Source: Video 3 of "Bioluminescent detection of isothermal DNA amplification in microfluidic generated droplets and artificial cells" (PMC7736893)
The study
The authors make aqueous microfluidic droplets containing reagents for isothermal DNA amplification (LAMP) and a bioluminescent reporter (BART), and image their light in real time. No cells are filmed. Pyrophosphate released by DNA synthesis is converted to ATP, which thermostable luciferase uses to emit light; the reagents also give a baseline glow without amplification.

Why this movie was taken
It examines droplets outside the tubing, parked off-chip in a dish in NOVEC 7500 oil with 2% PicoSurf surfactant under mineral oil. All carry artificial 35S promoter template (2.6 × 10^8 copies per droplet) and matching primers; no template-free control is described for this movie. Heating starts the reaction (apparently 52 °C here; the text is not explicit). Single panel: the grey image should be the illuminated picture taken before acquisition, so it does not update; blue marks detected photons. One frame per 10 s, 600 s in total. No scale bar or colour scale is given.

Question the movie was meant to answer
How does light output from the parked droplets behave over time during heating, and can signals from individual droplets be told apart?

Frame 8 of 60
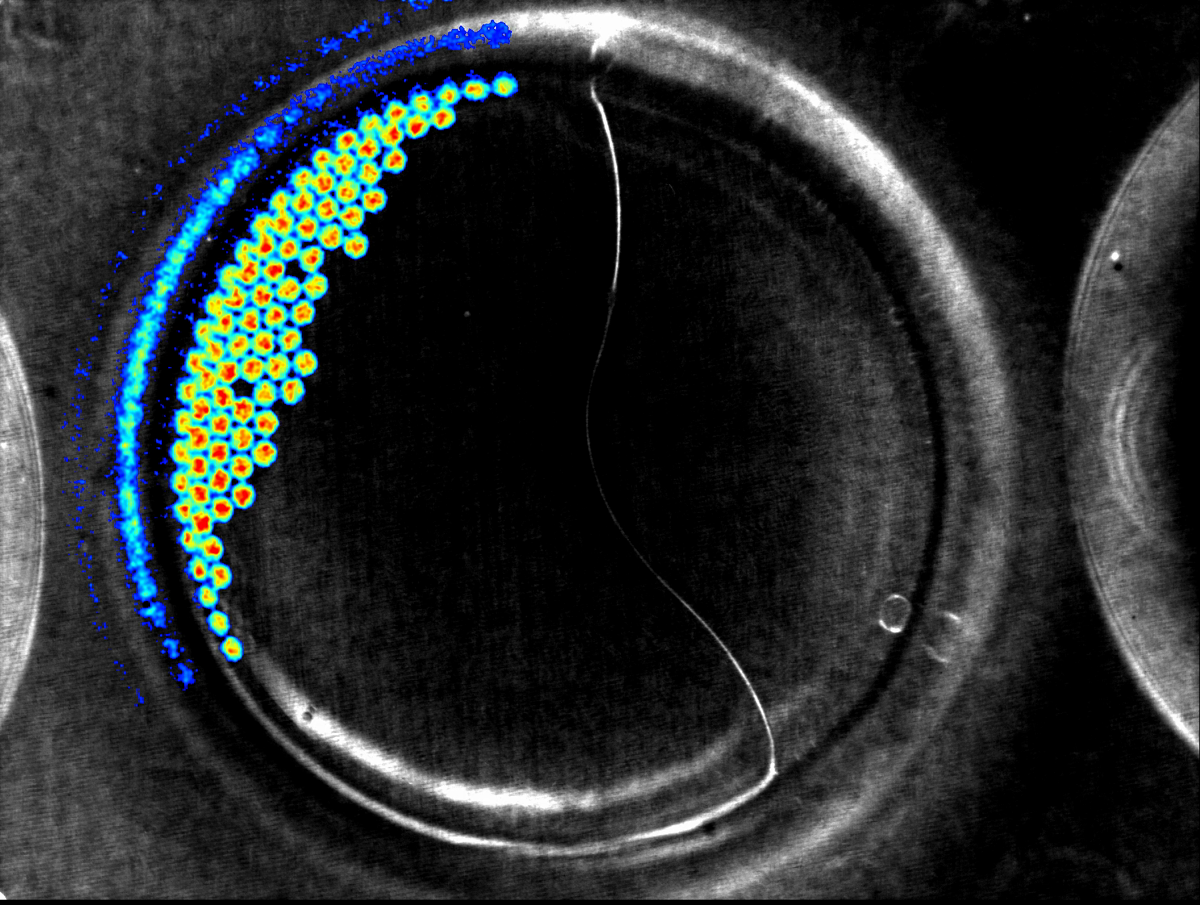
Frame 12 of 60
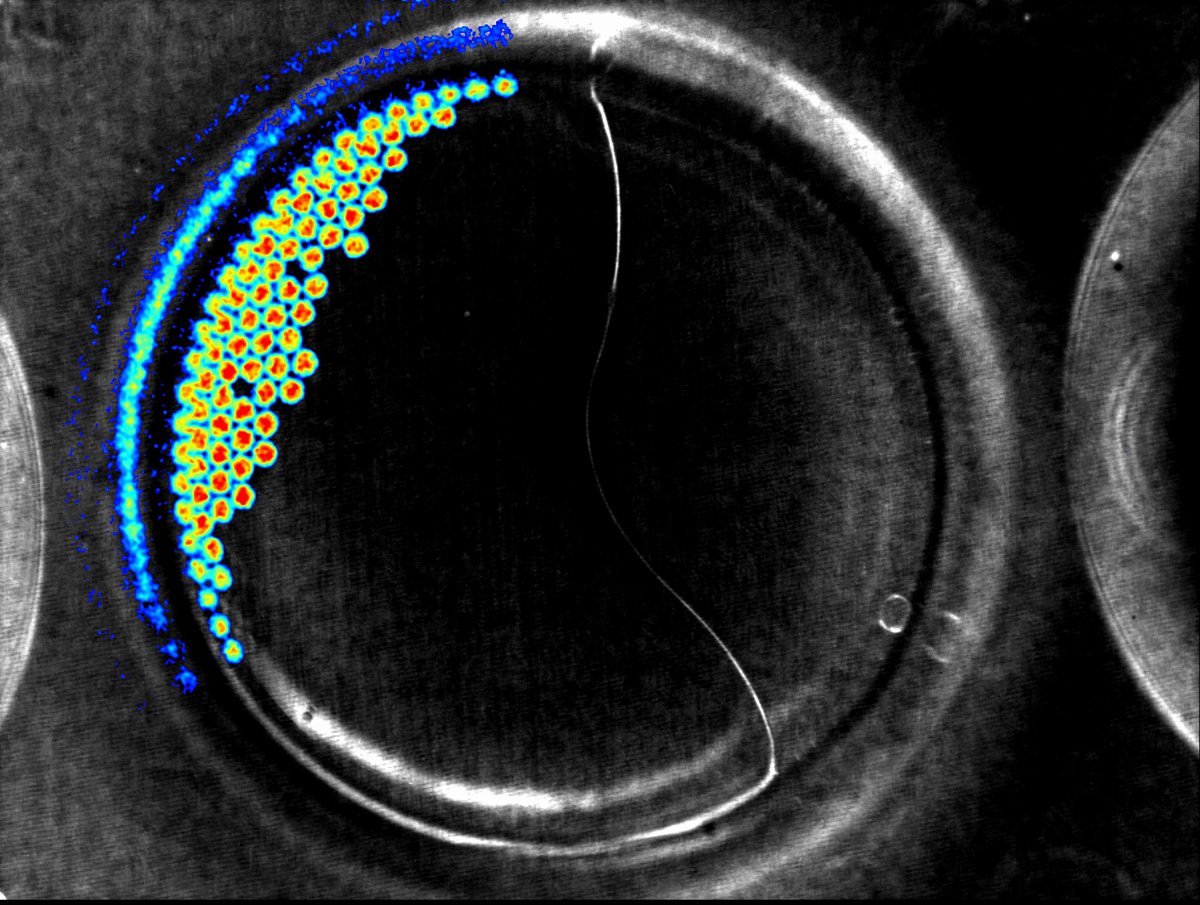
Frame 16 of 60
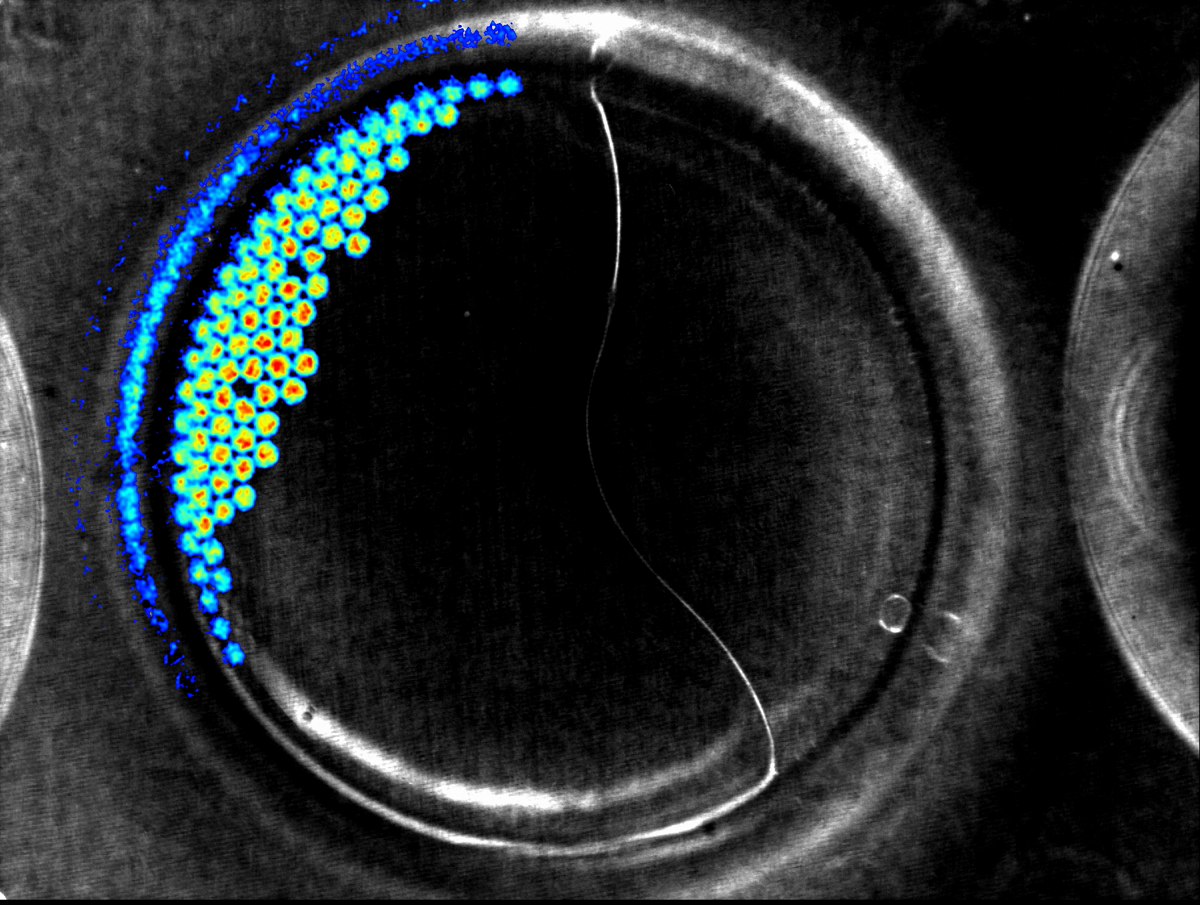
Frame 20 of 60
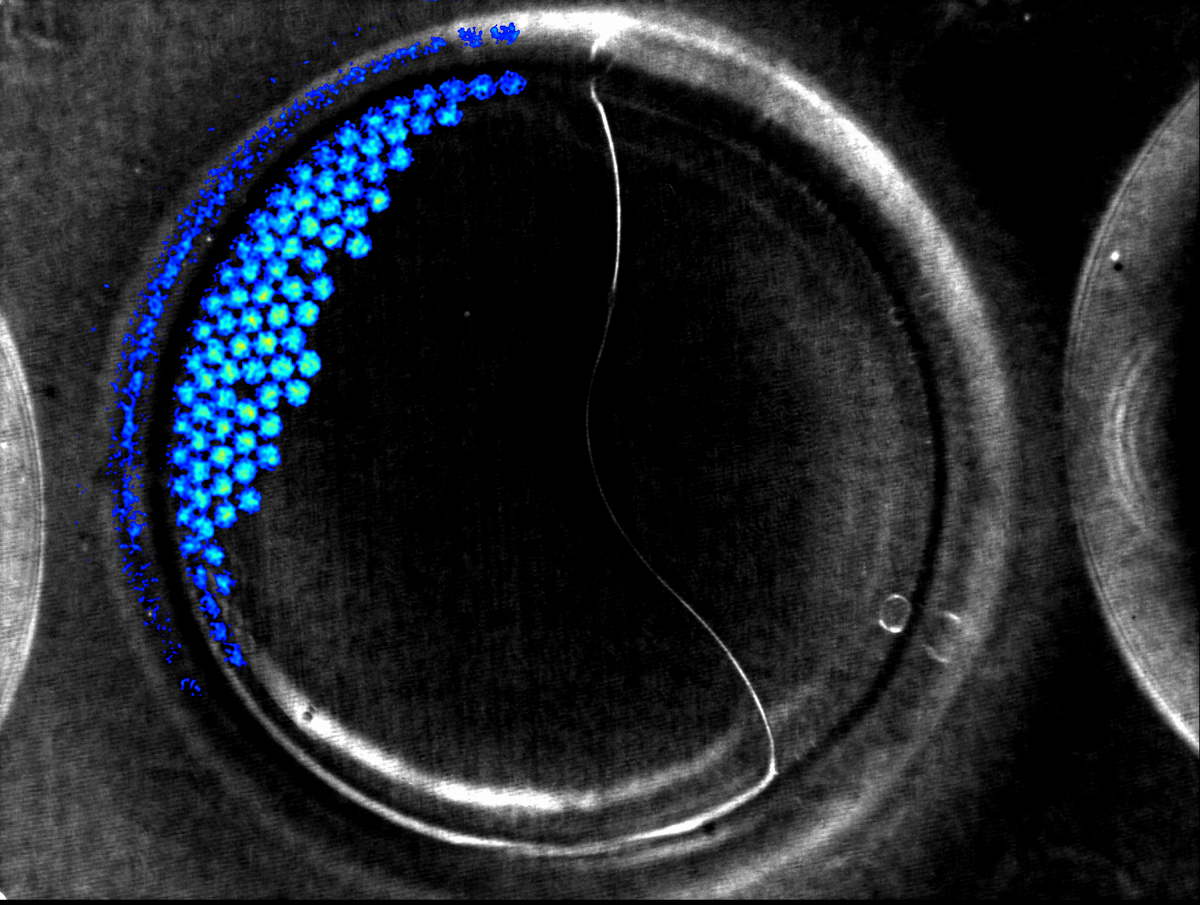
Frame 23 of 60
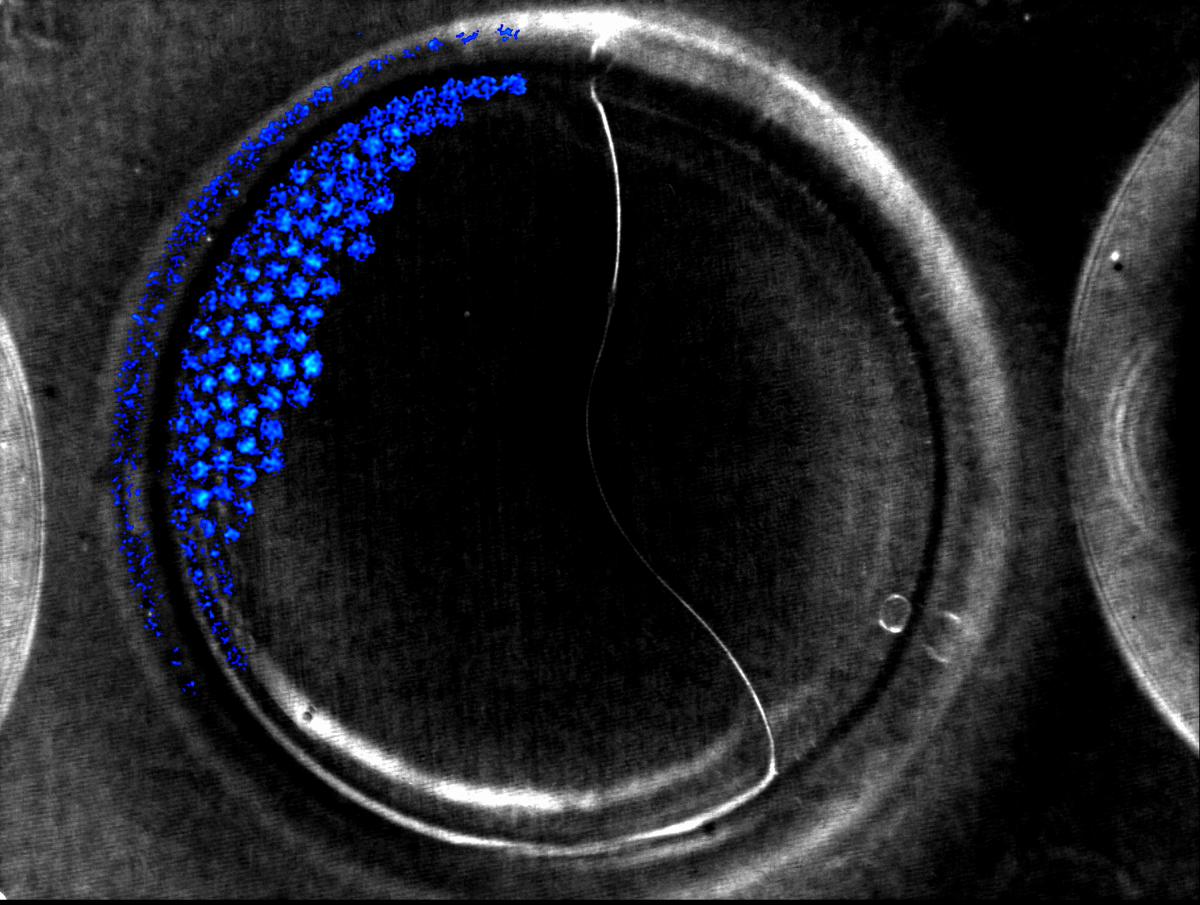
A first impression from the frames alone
Pulse length varies with position much more than pulse onset. Frames: the raft brightens almost together through frames 3-6, but the lower tip is already dimming by frame 12 while the middle raft stays near maximum, and the lag persists to frame 23. Inference: a shared start with different shut-off times points to position-dependent consumption of adenosine phosphosulfate or position-dependent loss of luciferase, rather than different template loads. A warmer edge, reagent exchange with more exposed oil, or less neighbour glow at the single-file tip could each contribute.

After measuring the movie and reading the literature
Droplets near the dish wall finish glowing sooner
In one dish of 85 droplets sharing one DNA-copying mix, all 7 at the lower tip peaked and faded roughly 20-30 seconds before those in the middle, a real pattern that looks like uneven reaction speed across the dish; its cause was not tested.

What could not be tested comes first: there is one dish, no temperature record, no rotated repeat and no second parked raft. The cause below is inference.

All droplets carry one mix: DNA amplification releases pyrophosphate, which becomes ATP and light; the light then fades as substrate runs out and pyrophosphate inhibits luciferase. The first reader saw the raft brighten together but the lower tip fade early, and inferred a shared start with separate shut-off times.

The observation holds. Of 7 tip droplets, all 7 peak earlier, fall earlier and show shorter displayed pulses than every one of 27 mid-raft droplets, by about 2.0, 2.6 and 2.1 frames of 10 s. This is well above measurement noise. The tip is one end of a map over 85 droplets: 16 of the 20 latest peaks lie on the inner side, and position explains about 80% of peak and fall timing.

The inference survives only in part. Onset is not fully shared: 7 of 7 tip droplets rise before the mid median, 5 of 7 before every mid droplet. The movie also hides faint light, which shortens dim pulses. Simulating that alone predicts no peak shift and under half a frame of fall at plausible thresholds, so it exaggerates the pattern but cannot create it. After calibration the tip leads by 0.9, 1.9 and 2.0 frames at rise, peak and fall; fall-minus-peak is beyond the mid range in 0 of 7. Most of the lead is therefore in place by the peak, where APS level has little published effect.

Evidence against my reading: width remains about one frame shorter; simple offsets leave the fall about half a frame further ahead than the peak; the wall reflection shows early fall without clearly early rise; and several curve models fit about equally. Droplets in tubing also show a fall gradient, but it tracks brightness and display saturation and is not a simple speed-up, so I do not count it as a replicate.

Exposure to oil predicts the wrong sign on the inner edge. Uneven heat-up remains my preferred cause at about 60%: dishes sat directly on a heat block with a warm-start enzyme, and a LAMP instrument paper measured position-dependent timing of up to 19 s from heating lag. Wall contact or local enzyme loss remain possible.

The paper plots seven inner-edge droplets and reports greater off-chip spread, with no position map. This is a real, ordinary effect, useful as a caution when timing is read as DNA load.

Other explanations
Display threshold and dim tip: real contributor, not sufficient. A simulation using the mid curve at tip brightness predicts, for offsets 0.2-0.5, rise +0.14 to +0.27, peak 0, half-fall -0.26 to -0.49 frame; observed -0.47, -1.92, -2.68. It accounts for part of the width difference. As sole cause 3%.

APS depletion or luciferase loss set locally (first reader): not excluded, weakened, about 15%. Against: peak moves, and APS level had little effect on peaking time in published BART. For: residual width difference, and the reflection and tubing patterns. Luciferase loss was not tested and could itself be thermal.

Neighbour glow: displayed light is zero about 15 px from the end droplet and in the vacancy, but glow under the threshold is invisible. Neighbour count: no effect on peak or 70%-fall, but a small one on brightness and on rise (0.07 +/- 0.02 frame). 3%.

Reagent exchange at exposed oil: 5 exposed inner-edge droplets peak at 12.08 and half-fall at 19.53, v 11.16 and 19.15 for 20 well-surrounded mid droplets, opposite to prediction; but 4 low-neighbour wall droplets are early (10.35, 18.35), so exposure and wall cannot be fully separated at the wall. 4%.

Wall, plastic or surfactant contact (the authors' general suggestion): fits wall-side droplets being early, does not by itself give the gradient along the wall row. 10%.

Template, volume or loading order: untested, 5%.

Drift: about 2-6 px by frame 24, tracked; rejected.

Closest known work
Nearest: PMC9524685 (opened passages). Colorimetric LAMP in a heat block: tube location shifts time-to-result by up to 19 s, attributed to heat-up lag. Same: position-dependent LAMP timing of the same size. Differs: tubes, colour readout, no post-peak fall; middle tubes are faster there. Left as new: a droplet-by-droplet map in one dish, with the rise, peak and fall all measured.

PMC2994769 (opened passages): BART kinetics; APS changes switch-off with little effect on peaking time. Same chemistry; no spatial map.

PMC6279926 (opened passages): LAMP-BART time-to-peak spread among wells; no position map in the passages read.

PMC3388468 (opened passages): LAMP-BART at 60 C; no position effect in the passages read.

PMC7736893 (source, opened): larger Tmax spread off-chip, no position.

Searches on partition position and thermal gradient gave nothing closer than PMC9524685.

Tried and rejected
Six curve models were fitted; none is uniquely chosen. Calibrated half-fall was dropped because it meets the late shoulder; 70% fall was used. Calibration uses hand-read points from the Fig. 3d mean of 7 ROIs, so a range of plain offsets was also run; the peak lead stays -1.7 to -1.9 frames throughout. My first view that the tubing movie supports the same speed-up was withdrawn: fall tracks brightness, rise does not follow fall. A late shoulder, stronger at the upper tip (about 75 v 35 units), was seen but not pursued.

